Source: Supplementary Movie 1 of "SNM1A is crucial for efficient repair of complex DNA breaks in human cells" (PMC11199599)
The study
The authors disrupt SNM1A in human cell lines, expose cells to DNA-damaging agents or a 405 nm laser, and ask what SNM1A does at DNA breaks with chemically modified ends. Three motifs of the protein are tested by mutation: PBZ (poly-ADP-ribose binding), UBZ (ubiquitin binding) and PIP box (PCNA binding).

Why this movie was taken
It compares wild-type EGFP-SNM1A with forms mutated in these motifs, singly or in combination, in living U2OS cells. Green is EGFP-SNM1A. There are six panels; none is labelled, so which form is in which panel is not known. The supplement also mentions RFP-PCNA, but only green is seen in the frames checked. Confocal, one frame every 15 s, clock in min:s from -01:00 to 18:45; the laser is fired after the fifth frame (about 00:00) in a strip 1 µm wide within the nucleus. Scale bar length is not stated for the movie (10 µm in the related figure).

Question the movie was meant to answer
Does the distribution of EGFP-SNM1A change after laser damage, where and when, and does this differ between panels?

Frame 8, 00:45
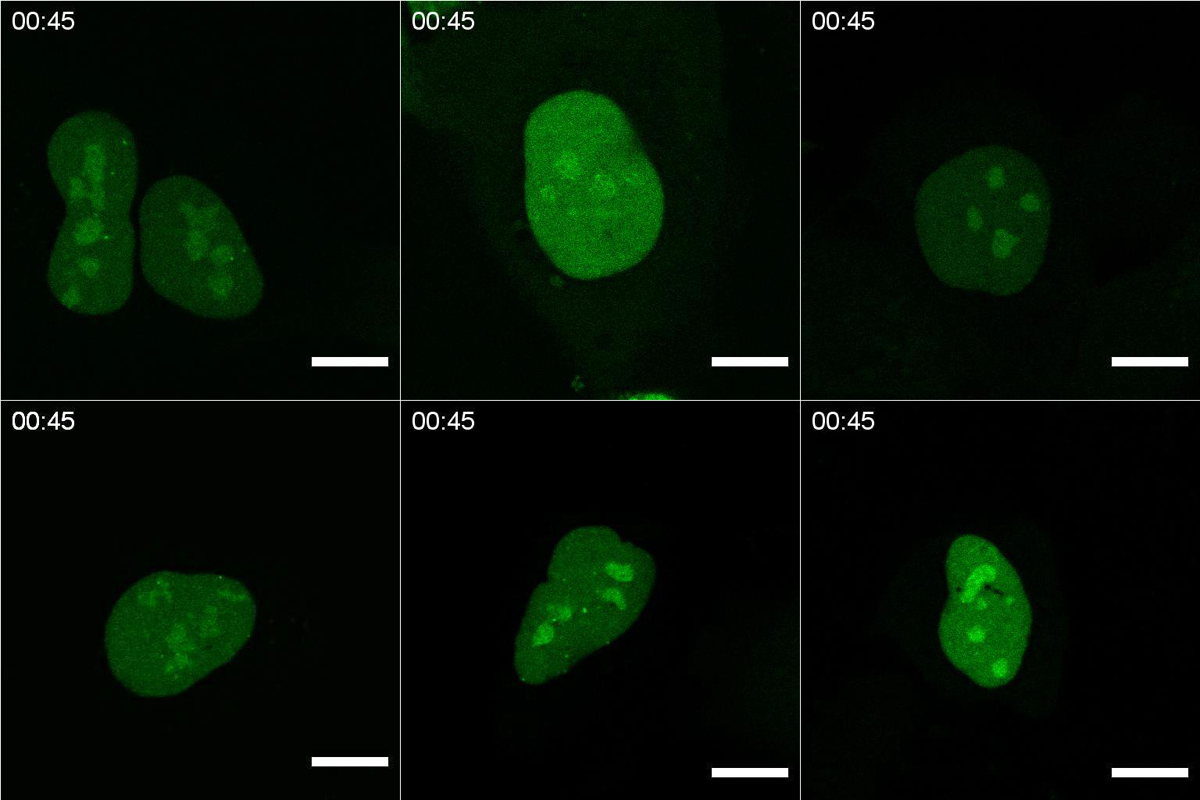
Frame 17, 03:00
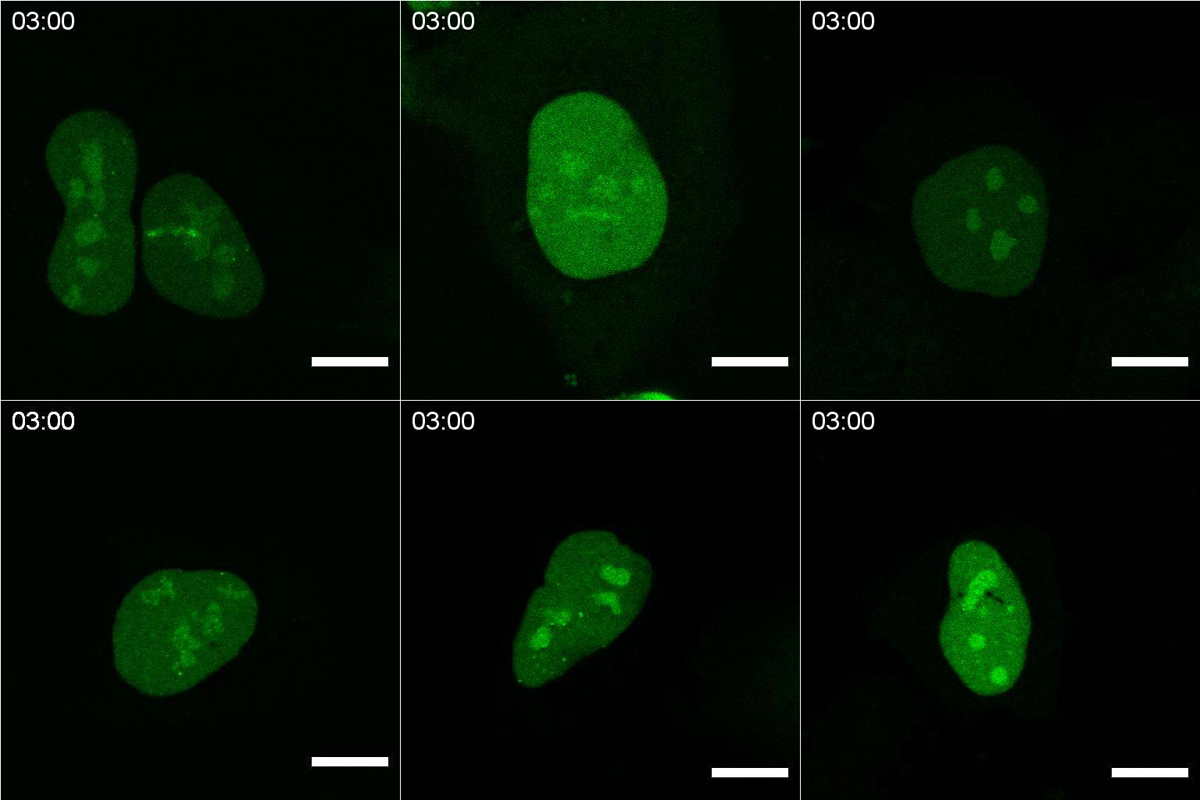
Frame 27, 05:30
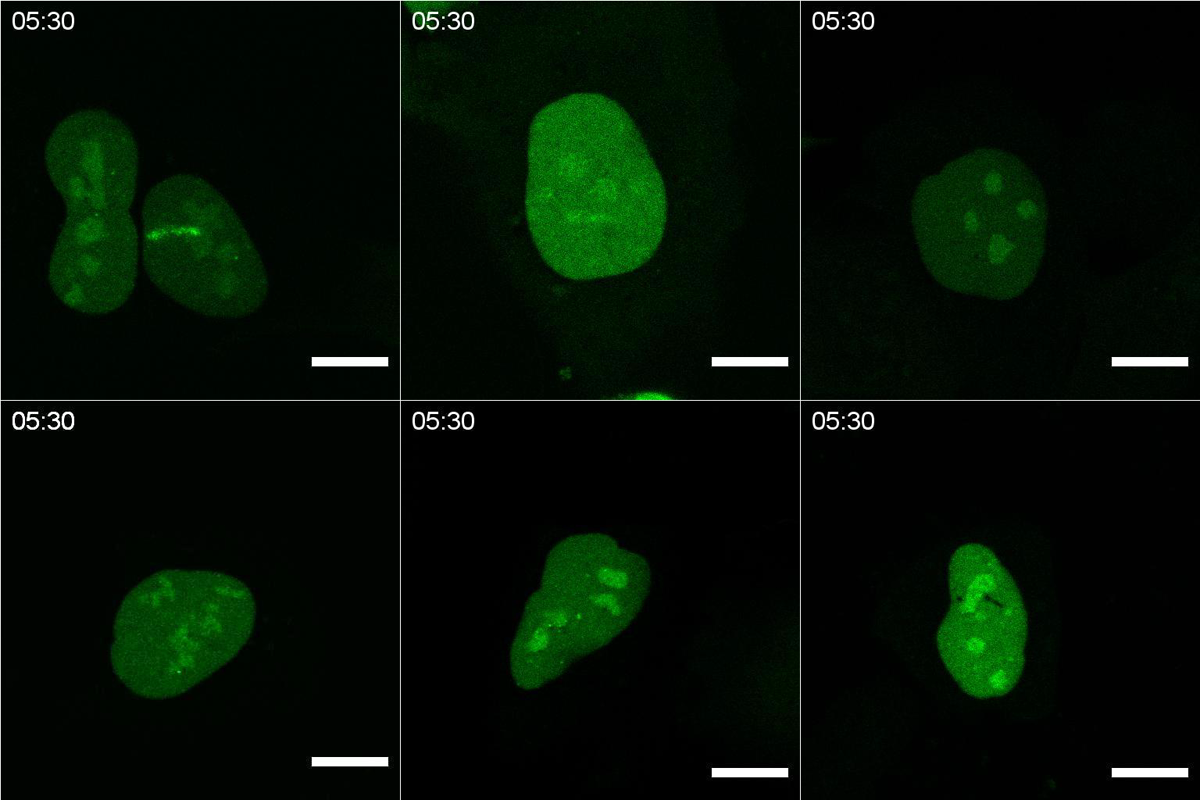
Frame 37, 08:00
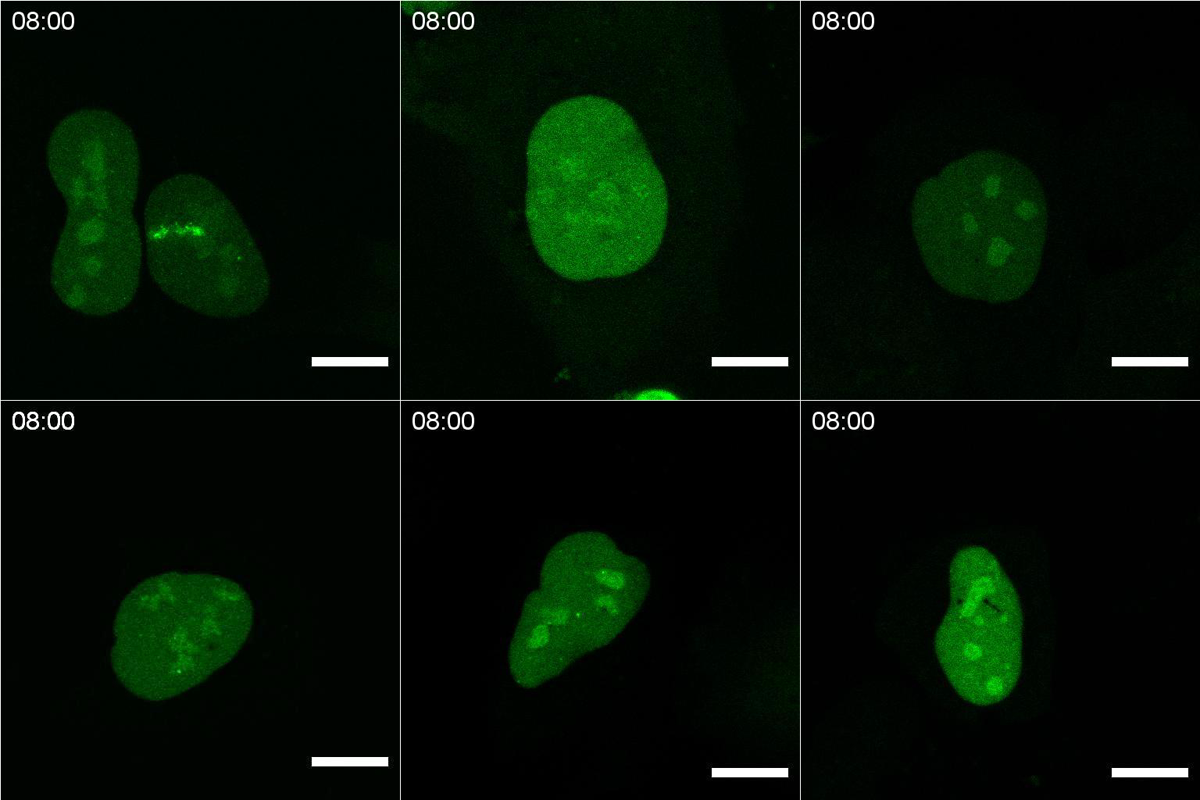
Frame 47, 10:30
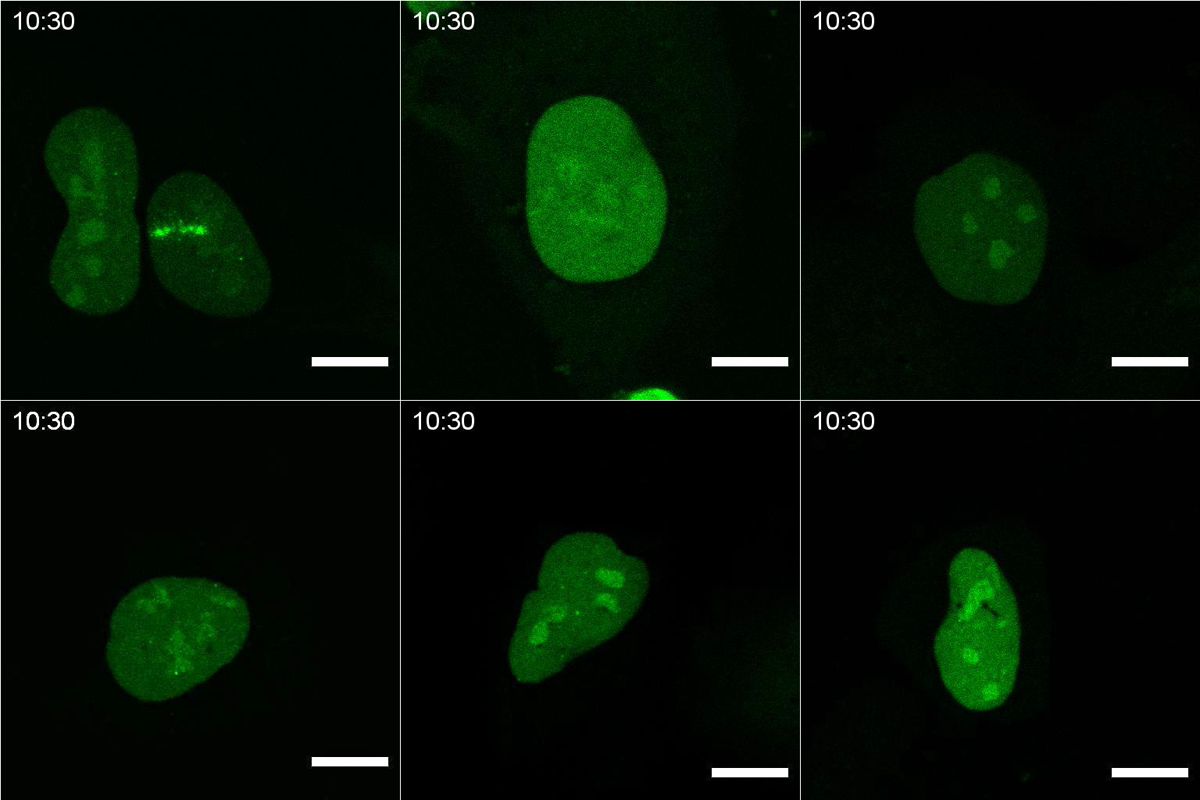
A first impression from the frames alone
Two forms of response differ in order as well as strength: the weaker line appears and peaks first, then loses about half its gain. Seen: the top middle line is detectable by 00:45, peaks by about 03:00 and falls to about half its excess. The top left stripe emerges by about 01:00, builds to about 12:00 and then holds. A simple loss of affinity would more likely give a smaller copy of one curve. Inference: SNM1A may arrive by one contact and be retained by another, with the top middle form lacking retention. Poly-ADP-ribose is known to be early and transient, while PCNA and ubiquitin signals last longer, so PBZ-led arrival followed by PIP or UBZ-led holding is one candidate. The bright free pool in the top middle nucleus and its unknown cell-cycle stage are rival explanations.

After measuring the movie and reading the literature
Weak mutant stripe peaks early, then fades
In one cell, an altered form of the repair enzyme SNM1A gathers at laser-damaged DNA for about two and a half minutes and then loses about half of that gain, while the normal form keeps building up; the paper already plots both behaviours, and its data point to arrival through the sliding clamp PCNA and not through poly-ADP-ribose as first guessed.

Of six lasered nuclei, one shows a weak line that peaks early and fades, one builds a strong stripe, and four show none. The weak line (top middle) reaches 1.29 times its pre-laser level at about 02:15-02:45 and ends at 1.13. It stands well outside placebo rows and the shape survives twelve strip choices. The strong stripe (top left) is level with it by about 01:15 and keeps building until about 12 min in absolute excess. So 'peaks first, then loses half its gain' is confirmed in one cell. 'Appears first' is not firm, because the top left strip was bleached far more deeply, and the paper's averages rise together for 2.5-3 min.

Several measurements temper this. Nucleoli in the same cell lost 7-37% of their contrast excess and the line broadened, so some of the loss may be optical. In Movie 2 wild type rises until about 17 min, so a plateau at 12 min is one of two cells.

The paper contains the answer. Fig. 5B's wild-type example is the top left pair of cells. Fig. 5E has one strong, one weak early-peaking and four flat forms, matching the six panels. The weak one is the UBZ+PBZ double mutant; assigning it to the top middle panel is my inference.

That reverses the first reader's specific mechanism. Arrival and retention by different contacts agrees with the authors, but PBZ-led arrival does not: the early-arriving form has no working PBZ or UBZ, only the PIP box for PCNA, and every form that combines PIP loss with another motif stays flat. PAR still helps, since Olaparib slows wild-type arrival, and the authors assign holding to UBZ and ubiquitinated PCNA. The movie itself tests no mechanism: it has no labels, no second cell per form and no residence times.

I asked whether the double mutant simply follows PCNA. Raw traces agree (r=0.83), but after removing trends they barely do (r=0.21, p=0.09), and PCNA relative to its fading pool does not decline. The published average PCNA curve does decline, so this stays open and unlikely on present evidence.

The nearest other work opened, on DNA ligase I and PCNA and on FAN1, fits the same picture for other proteins. The observation is real, but the authors already plot it with n=15, so interest is low.

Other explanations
(1) First reader's candidate, PBZ-led arrival then PIP/UBZ-led holding: about 7%. For: PAR is early (established), Olaparib slows wild-type arrival (Fig. 5F). Against: the matching form lacks PBZ yet overlays wild type for 2.5-3 min, and forms keeping only PBZ or only UBZ stay flat. The general half, different contacts for arrival and retention, survives. (2) Bright free pool (TM pre-laser mean 131 versus 60): shrinks the ratio but does not make it fall; excess over free pool goes 0.303 to 0.177, and the equally bright bottom right nucleus (129-144) has no stripe. About 10% as main cause; display scaling unknown. (3) Focus or general fading: supported in part by nucleolar loss of 7-37%; cannot by itself give the n=15 decline. About 15% as main cause in this cell. (4) Cell-cycle stage: wild type builds and holds in G1, S and G2 (Fig. 4E); the mutant was not staged. About 5%. (5) TM is the single PBZ or UBZ mutant: their averages top near 1.25 with little decline, or 1.45 near 9-10 min, and Fig. 5B shows other cells. About 8%. (6) The decline mirrors PCNA leaving: about 25%, see novel case. Rivals overlap.

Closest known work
Nearest: PMC11199599 itself (opened): same forms and same curves with n=15; nothing in the observation is left as new, only that the double mutant's early peak is not put into words. PMC2039748 (opened in passages): PCNA stably bound at laser damage while DNA ligase I, recruited through PCNA, turns over fast; same idea of PCNA-led arrival without firm holding, different protein. PMC5648898 (opened in passages): FAN1 nuclease uses PIP plus UBZ to bind ubiquitinated PCNA at stalled forks; same motif pairing, no such time courses in the passages read. PMC7607226, PMC8784325, PMC10205078: found in search, not opened.

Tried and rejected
First segmentation lost TL, BM and BR, redone; the red mask failed, so red was aligned with green coordinates. Checked and not sufficient: duplicate frames and saturation, placebo rows, broadening, bleach-only recovery, strip choice, strip scan of all panels. Rejected: 'appears first' as a firm difference (bleach depth). Lowered after the test: decline mirrors PCNA, since the detrended correlation and pool-normalised PCNA go against it. My wide bleach-zone mask shows TM only at 1.09 and steady: it dilutes a thin line, so it cannot by itself exclude a faint stripe; the strip scan covers this for the early windows.

